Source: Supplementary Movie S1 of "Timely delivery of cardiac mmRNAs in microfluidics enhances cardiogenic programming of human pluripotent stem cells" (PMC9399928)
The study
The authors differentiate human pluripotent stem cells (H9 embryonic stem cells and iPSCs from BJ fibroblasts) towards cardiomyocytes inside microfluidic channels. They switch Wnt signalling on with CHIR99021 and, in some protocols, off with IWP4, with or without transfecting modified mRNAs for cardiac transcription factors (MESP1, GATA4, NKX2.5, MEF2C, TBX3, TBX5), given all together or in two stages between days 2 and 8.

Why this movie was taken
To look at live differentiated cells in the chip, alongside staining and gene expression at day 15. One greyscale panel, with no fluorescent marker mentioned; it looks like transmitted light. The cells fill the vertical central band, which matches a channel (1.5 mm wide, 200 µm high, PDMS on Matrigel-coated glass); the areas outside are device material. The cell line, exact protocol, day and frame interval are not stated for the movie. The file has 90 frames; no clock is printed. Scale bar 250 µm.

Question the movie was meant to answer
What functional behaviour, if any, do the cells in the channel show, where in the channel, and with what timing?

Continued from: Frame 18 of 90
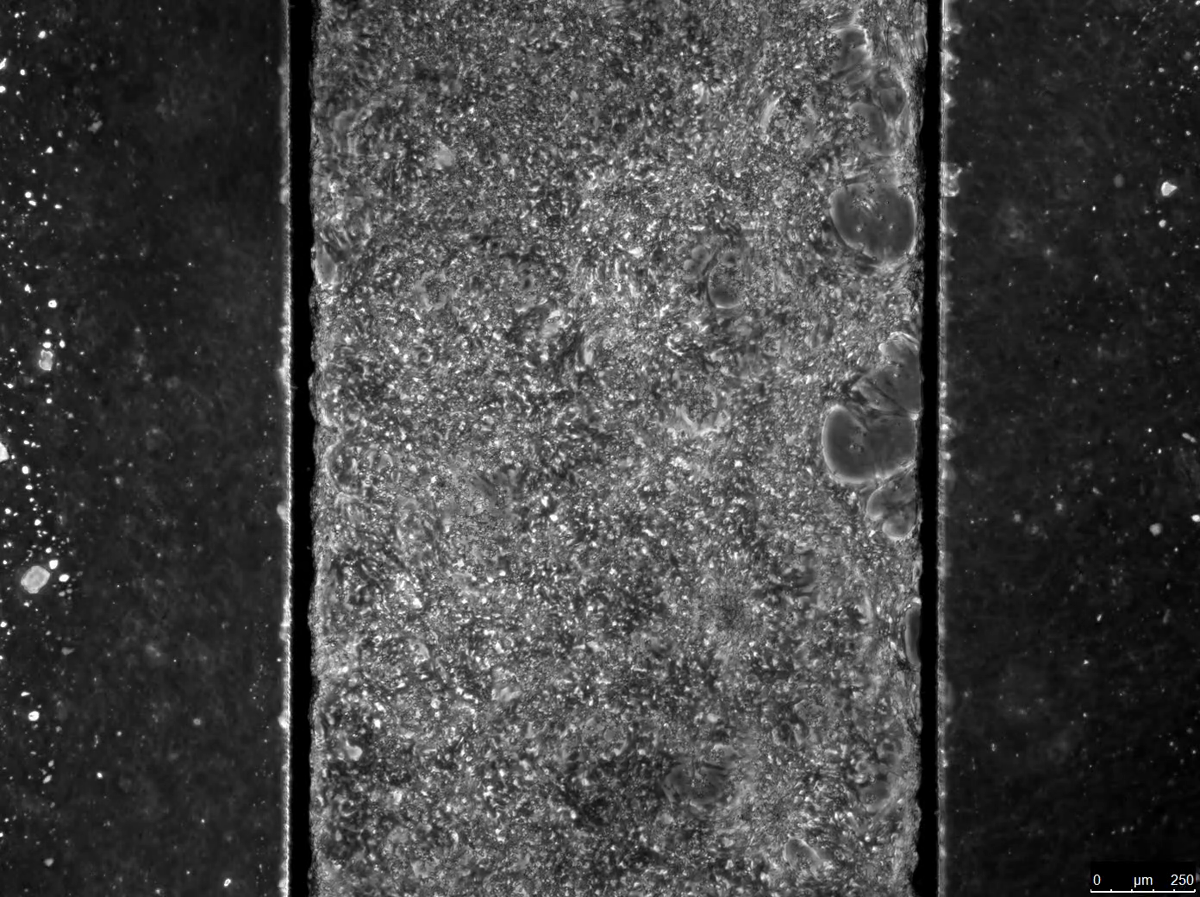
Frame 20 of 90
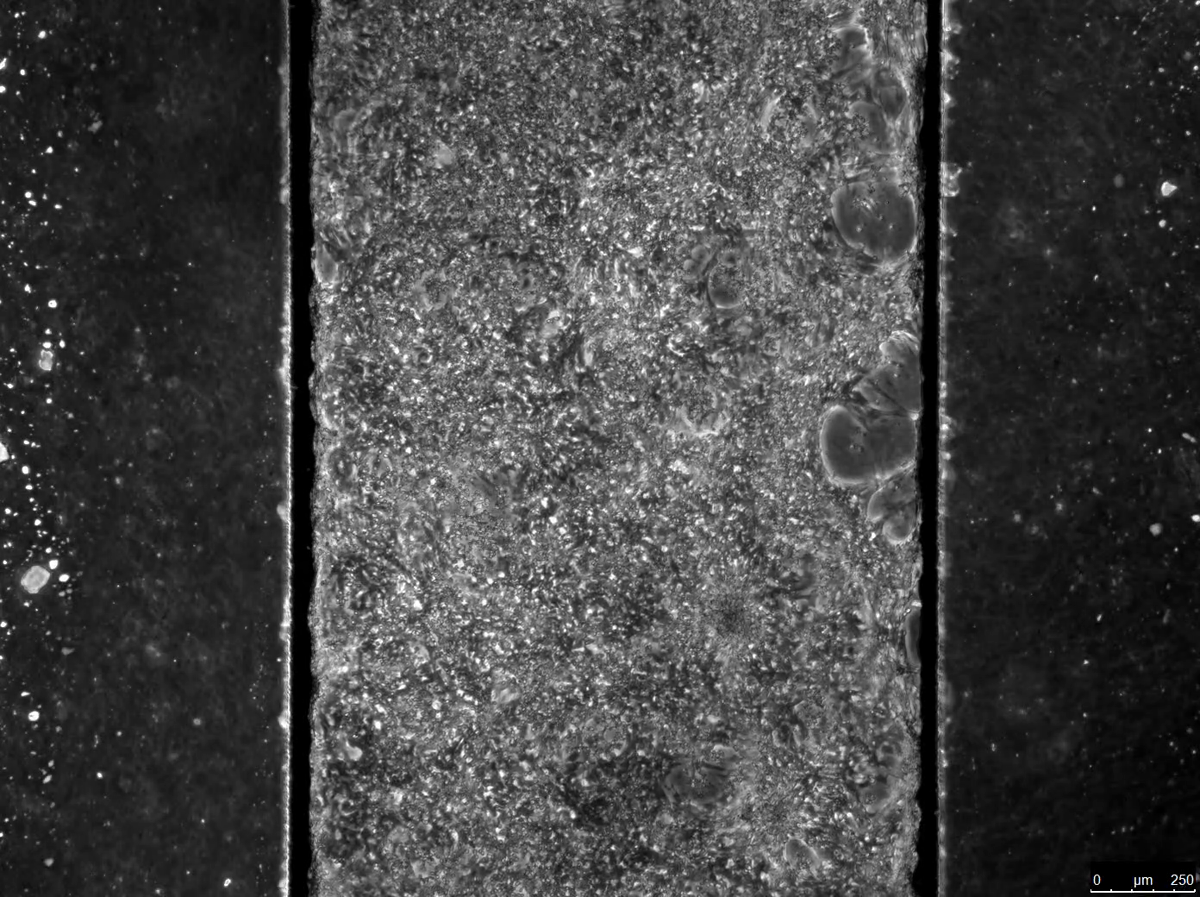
One beat is now spread across the channel, with its start and its recoil visible at the same time in different places. The first shift goes on to the tissue around the upper cyst at frames 19–20, while a second shift in the opposite direction begins at the cyst-free end at frames 18–19 and reaches mid-channel by frame 20. Each patch is carried about 4–6 µm towards the upper-cyst end and then about 3 µm past its starting point the other way, two to three frames later.

The cysts follow their neighbours. The lower cyst's inner rim moves about 4 µm wallward and 9 µm along the channel by frame 19, then reverses at frame 20, just as the upper cyst's rim is pushed about 3 µm wallward. Their different timing comes from the wave's travel and need not mean different tissue. A brief shift followed by its reversal, in the same order along the channel, fits cardiomyocytes contracting and then relaxing as calcium is pumped away. Slow migration or cyst swelling could not do this.

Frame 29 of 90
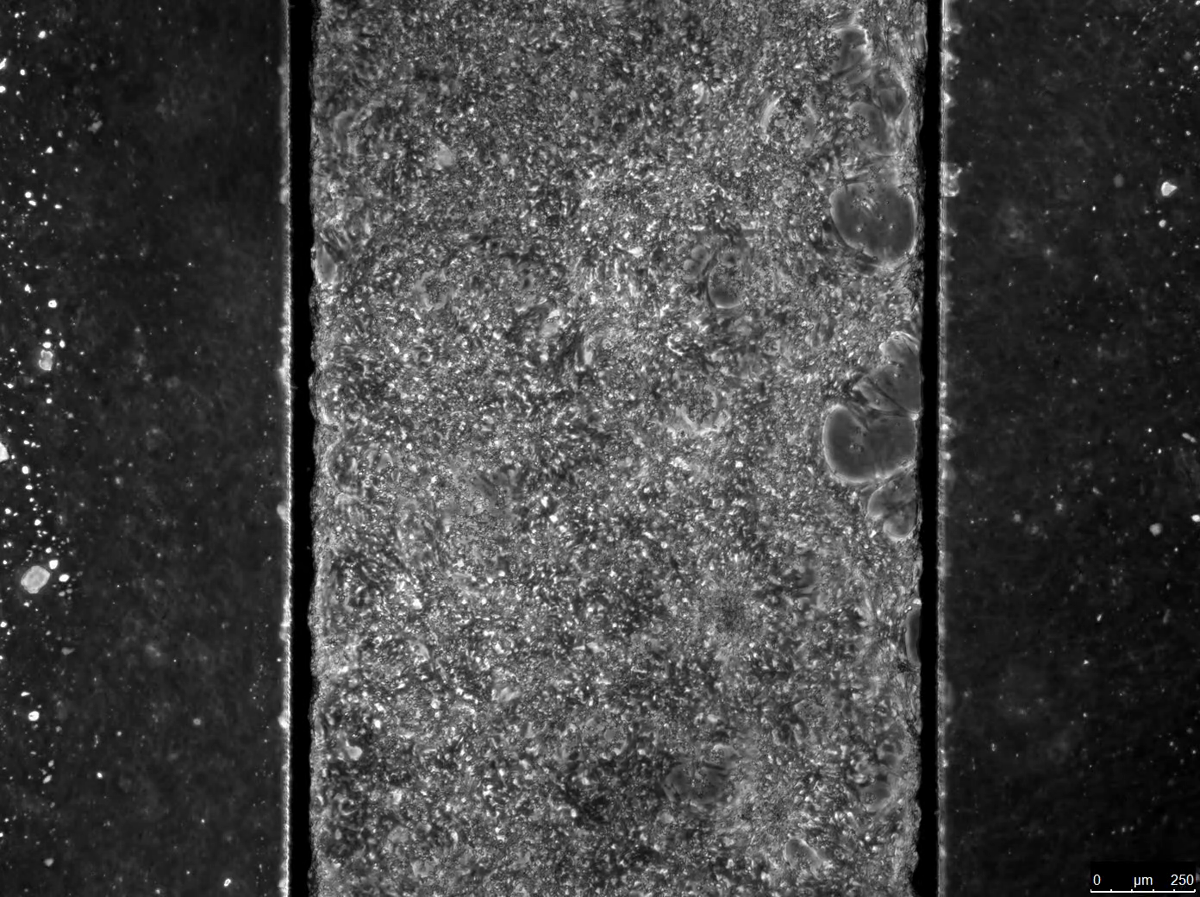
The first full beat finishes and the next one begins. The recoil passes the upper cyst by about frame 22 and leaves the field at frame 23. The sheet settles more slowly after that, and is nearly still at frames 25–26. A new wave then enters from the cyst-free end at frames 26–27 and has reached mid-channel and the lower cyst by frame 29, pushing its inner rim about 3 µm wallward and 5 µm along the channel. The upper tissue has barely begun to move, so activation is passed along the channel rather than shared at once.

This wave follows the previous one by about 10–11 frames, with the same starting end, direction and shape. That fits a single pacemaker region driving a coupled sheet: its cells drift to threshold, and each action potential is handed on through gap junctions to trigger calcium release and shortening. The slow settling before it fits calcium removal and elastic recoil, although neither is measured here. The source lies outside the field.

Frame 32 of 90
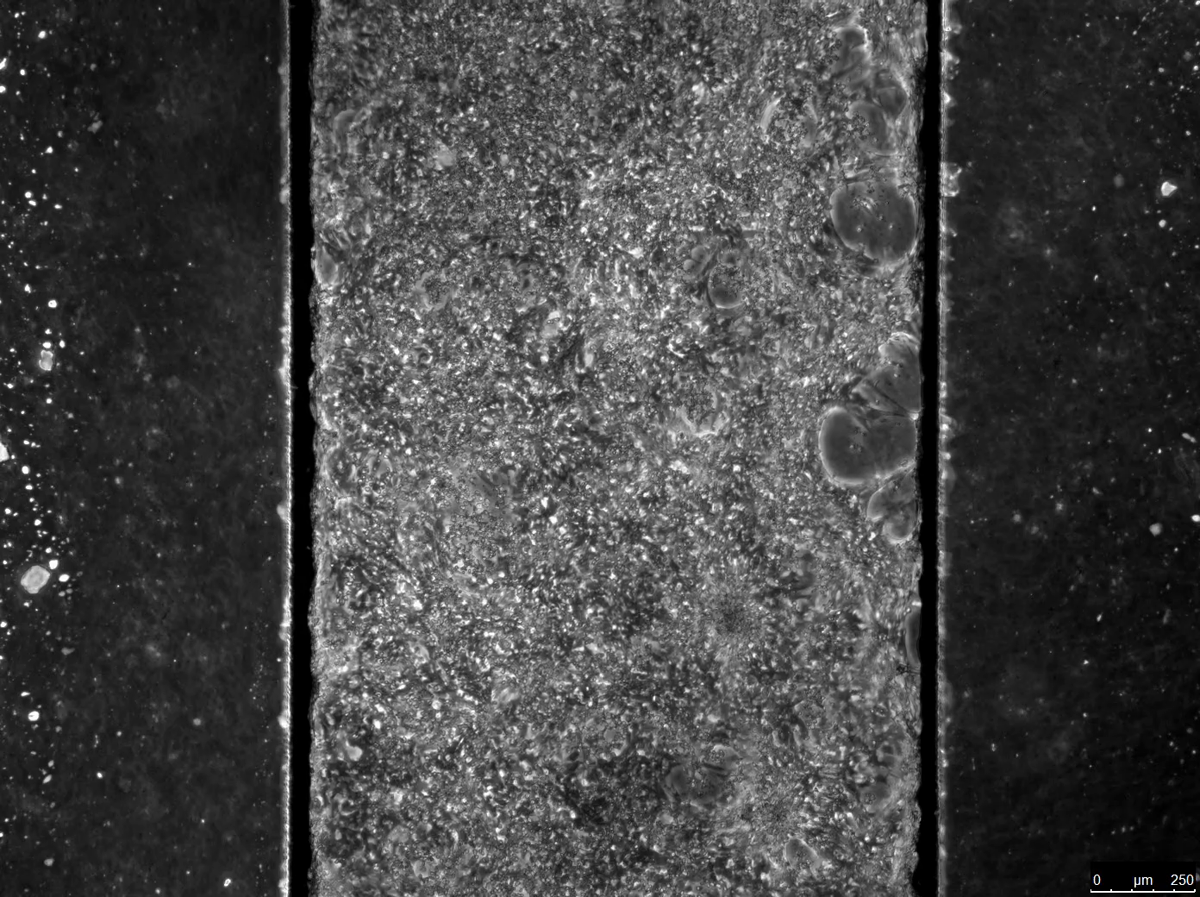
The beat runs its course along the channel. The first shift reaches the tissue around the upper cyst at frames 30–31. Meanwhile the cyst-free end is already recoiling at frame 30, and the recoil reaches mid-channel and the lower cyst by frame 32. The lower cyst's inner rim is drawn from about 3 µm wallward to about 4–5 µm towards mid-channel, and about 12 µm back along the channel. The upper cyst's rim moves too, about 2 µm wallward at frame 30 and then about 5 µm back along the channel.

Any one patch stays in its altered state for about three frames before the recoil arrives. Recoil that travels in the same direction as the onset, a fixed delay later, is expected if each cardiomyocyte contracts for a similar time after its own activation. Relaxation would then follow as SERCA and the sodium–calcium exchanger lower calcium and cross-bridges release; that mechanism is inferred. The apparent regional differences in recoil are differences in arrival time.

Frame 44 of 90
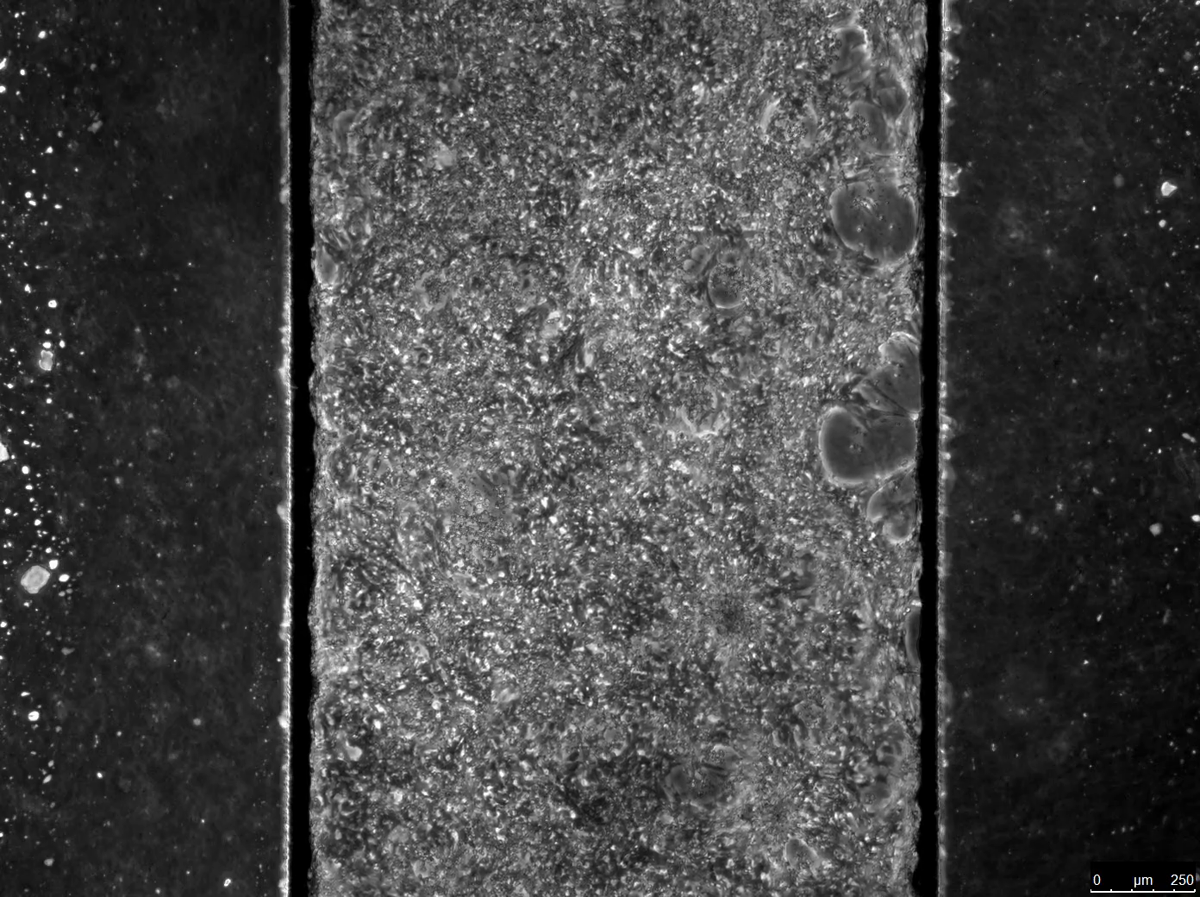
The tissue completes one relaxation, pauses, and then makes another full-sized beat. The recoil reaches the far end, beyond the upper cyst, at frame 34, and the sheet is still at about frames 36–37. The next wave enters from the cyst-free end at frames 38–39, passes mid-channel at 40–41 and the upper cyst at 42. By frame 44 the recoil wave is following it and has reached the lower cyst, whose inner rim, after moving about 3 µm wallward at frame 41, is now drawn about 5 µm the other way.

The wave arrives about 12 frames after the last one, with the same direction and nearly the same size, so the rhythm continues without a missed beat. In cardiomyocyte sheets, a repeated route like this usually means one dominant pacemaker region capturing its neighbours before they fire themselves. The travel across the field in 3–4 frames fits cell-to-cell conduction, though only the mechanical result is visible.

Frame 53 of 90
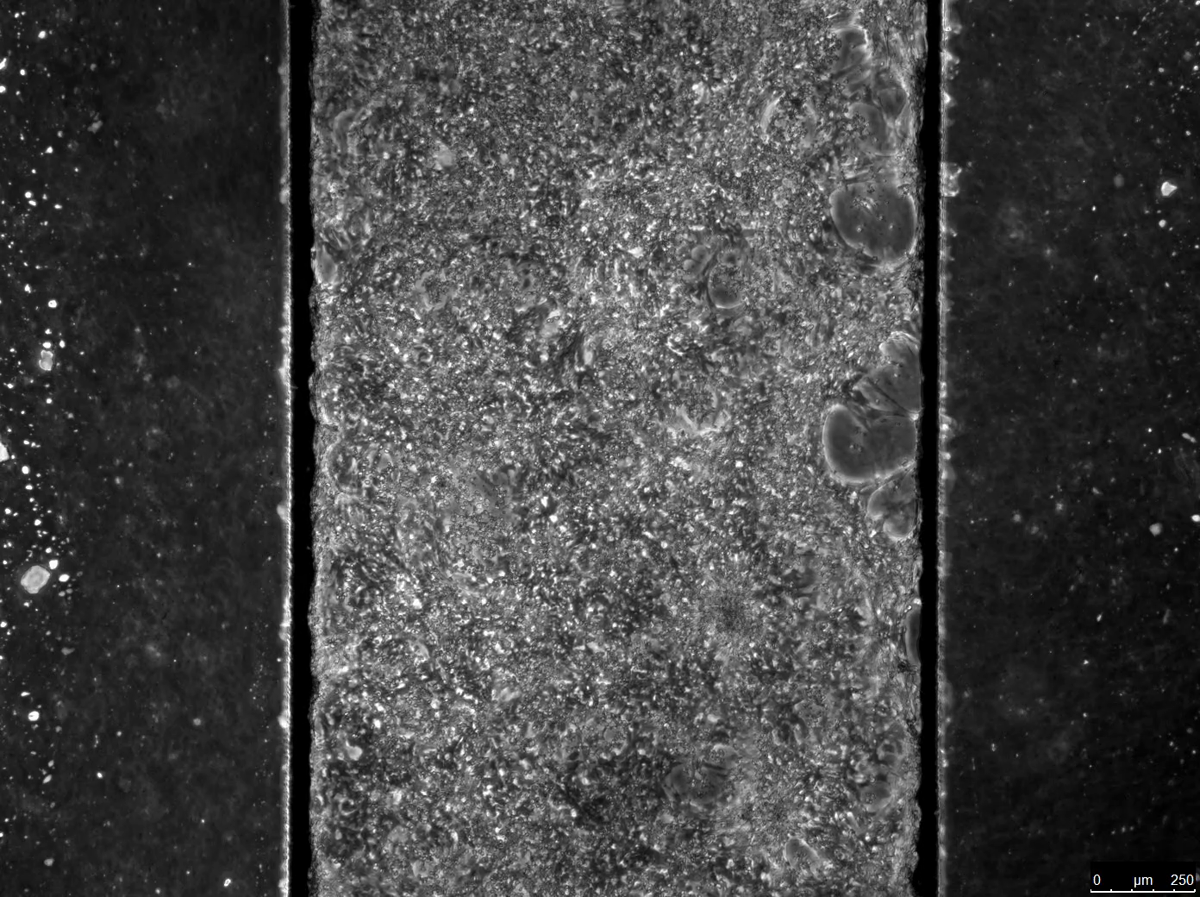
The tissue relaxes from one beat and starts another. The recoil passes the upper cyst at frame 45 and the far end at frame 46, and the sheet lies nearly still at frames 48–49. A new wave enters from the cyst-free end at frames 50–51 and reaches mid-channel and the lower cyst by frame 53, where the sheet is displaced by about 4 µm lengthwise and the cyst's inner rim is pushed about 3 µm wallward. The upper cyst has barely moved, because the front has not reached it. The channel walls stay fixed.

This onset again comes about 12 frames after the previous one, so the beating is regular so far. Each wave displaces the same patches by similar amounts in the same order, as expected if one source drives the same coupled cardiomyocytes against unchanged attachments. Between waves the pacemaker-like cells would be drifting back to threshold while working cells clear calcium, but this needs a voltage or calcium signal to confirm.

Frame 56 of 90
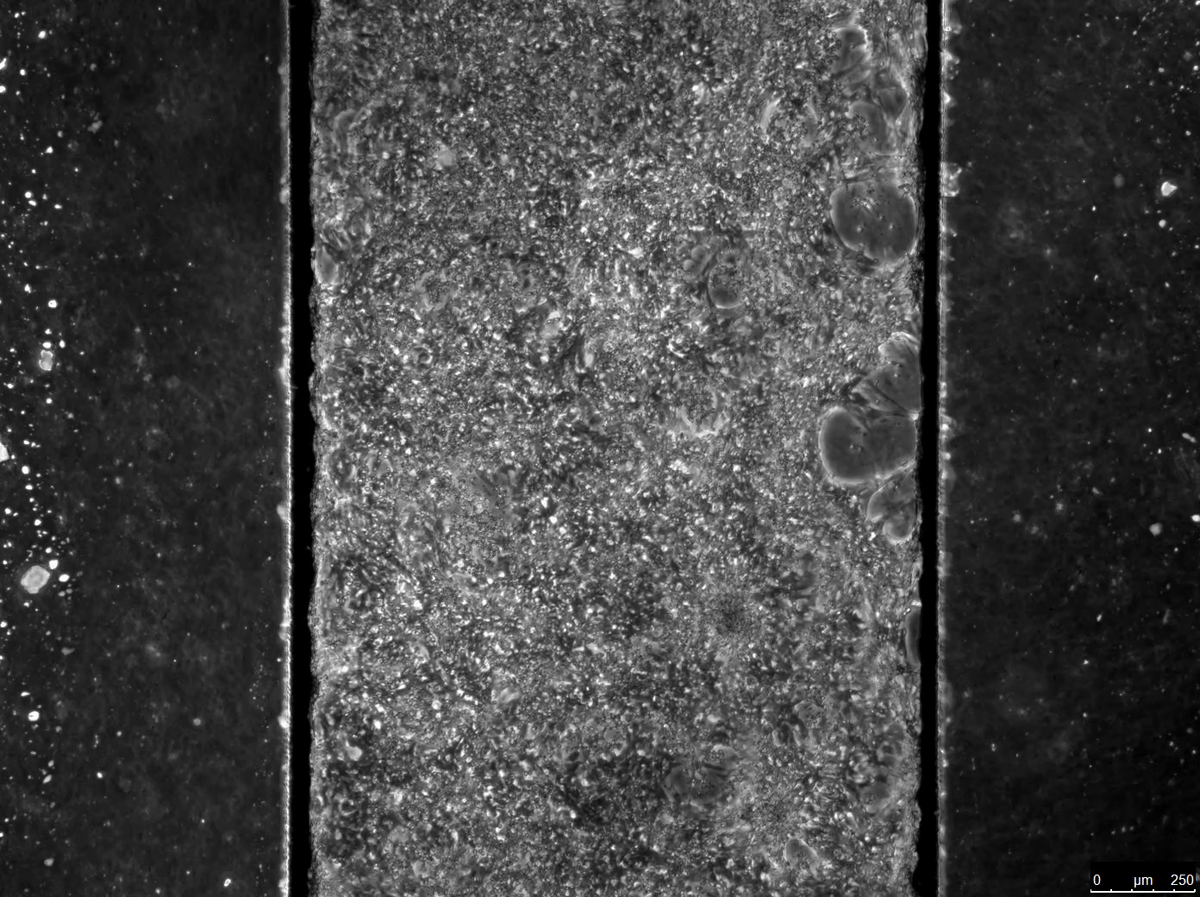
The beat moves on through the channel and the recoil follows it. The onset reaches the tissue around the upper cyst at frame 54, carrying its inner rim about 2 µm further wallward. The cyst-free end is already recoiling at that frame, and the recoil reaches mid-channel and the lower cyst by frame 56. The lower cyst's inner rim ends about 4–5 µm towards mid-channel of its quiet position and about 6 µm further along the channel, after having been displaced the other way at frame 53.

The sequence and the delays match earlier beats almost frame for frame. The cyst moves after the central sheet nearer the cyst-free end because the wave reaches it later, so no special viscous drag needs to be assumed. In the cells, falling calcium and detaching cross-bridges would release tension patch by patch, with matrix and cyst linings springing back. The overshoot past the quiet position probably reflects neighbours on the far side that are still changing tension.

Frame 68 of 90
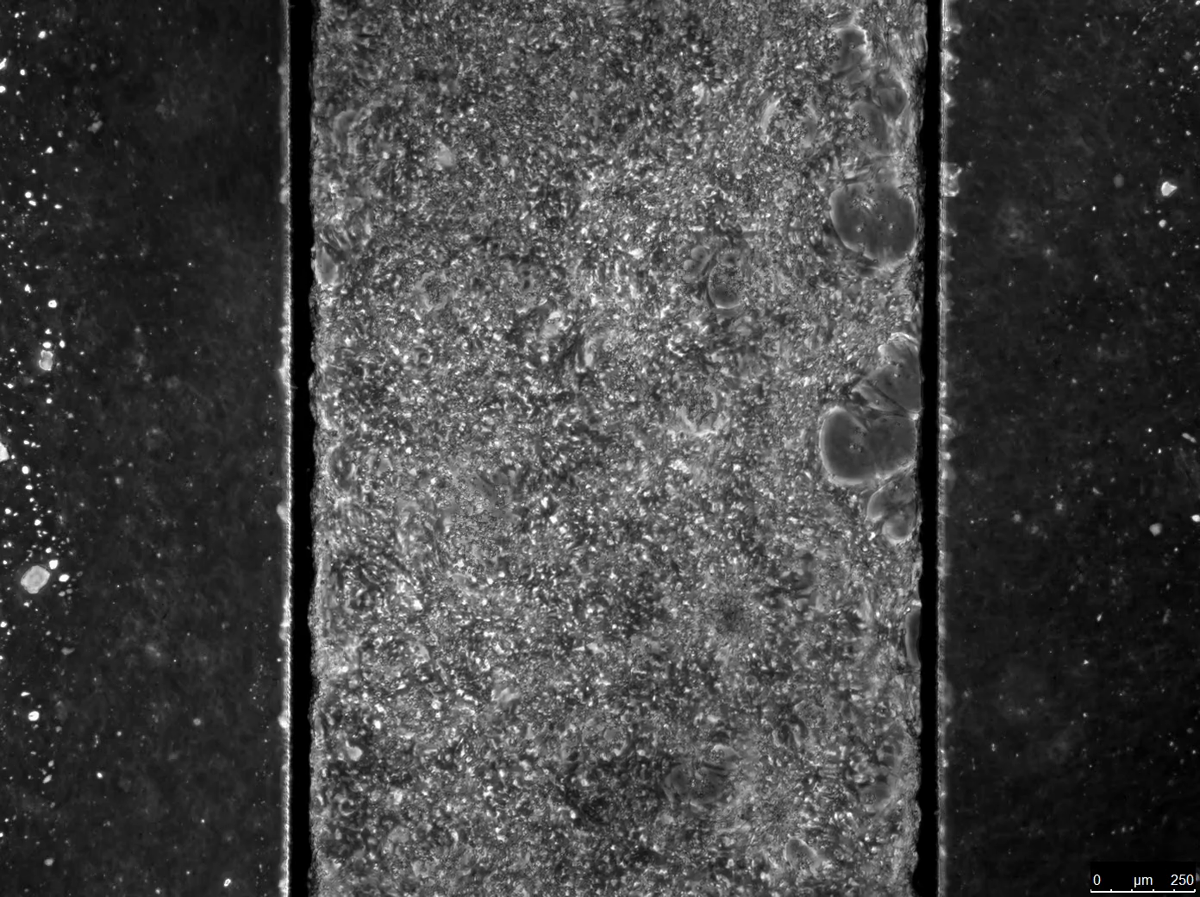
The tissue rests only briefly before another full beat crosses the channel. The recoil of the previous beat leaves the far end at frame 58, and the sheet is still at about frames 60–61. The next wave enters from the cyst-free end at frames 62–63, displaces mid-channel by about 4 µm at frame 64 and reaches the upper cyst at 65–66. Recoil follows from frame 66, and by frame 68 it has passed the lower cyst and is drawing on the upper one.

The onset comes about 11–12 frames after the last, so the rhythm holds. A regular beat with a constant route suggests that the sheet is driven by one stable pacemaker region, rather than by several competing ones, which would change the order in which patches move. The sheet returns to within about 1 µm of the same shape in each pause, as expected if its attachments to matrix and neighbours are stable.

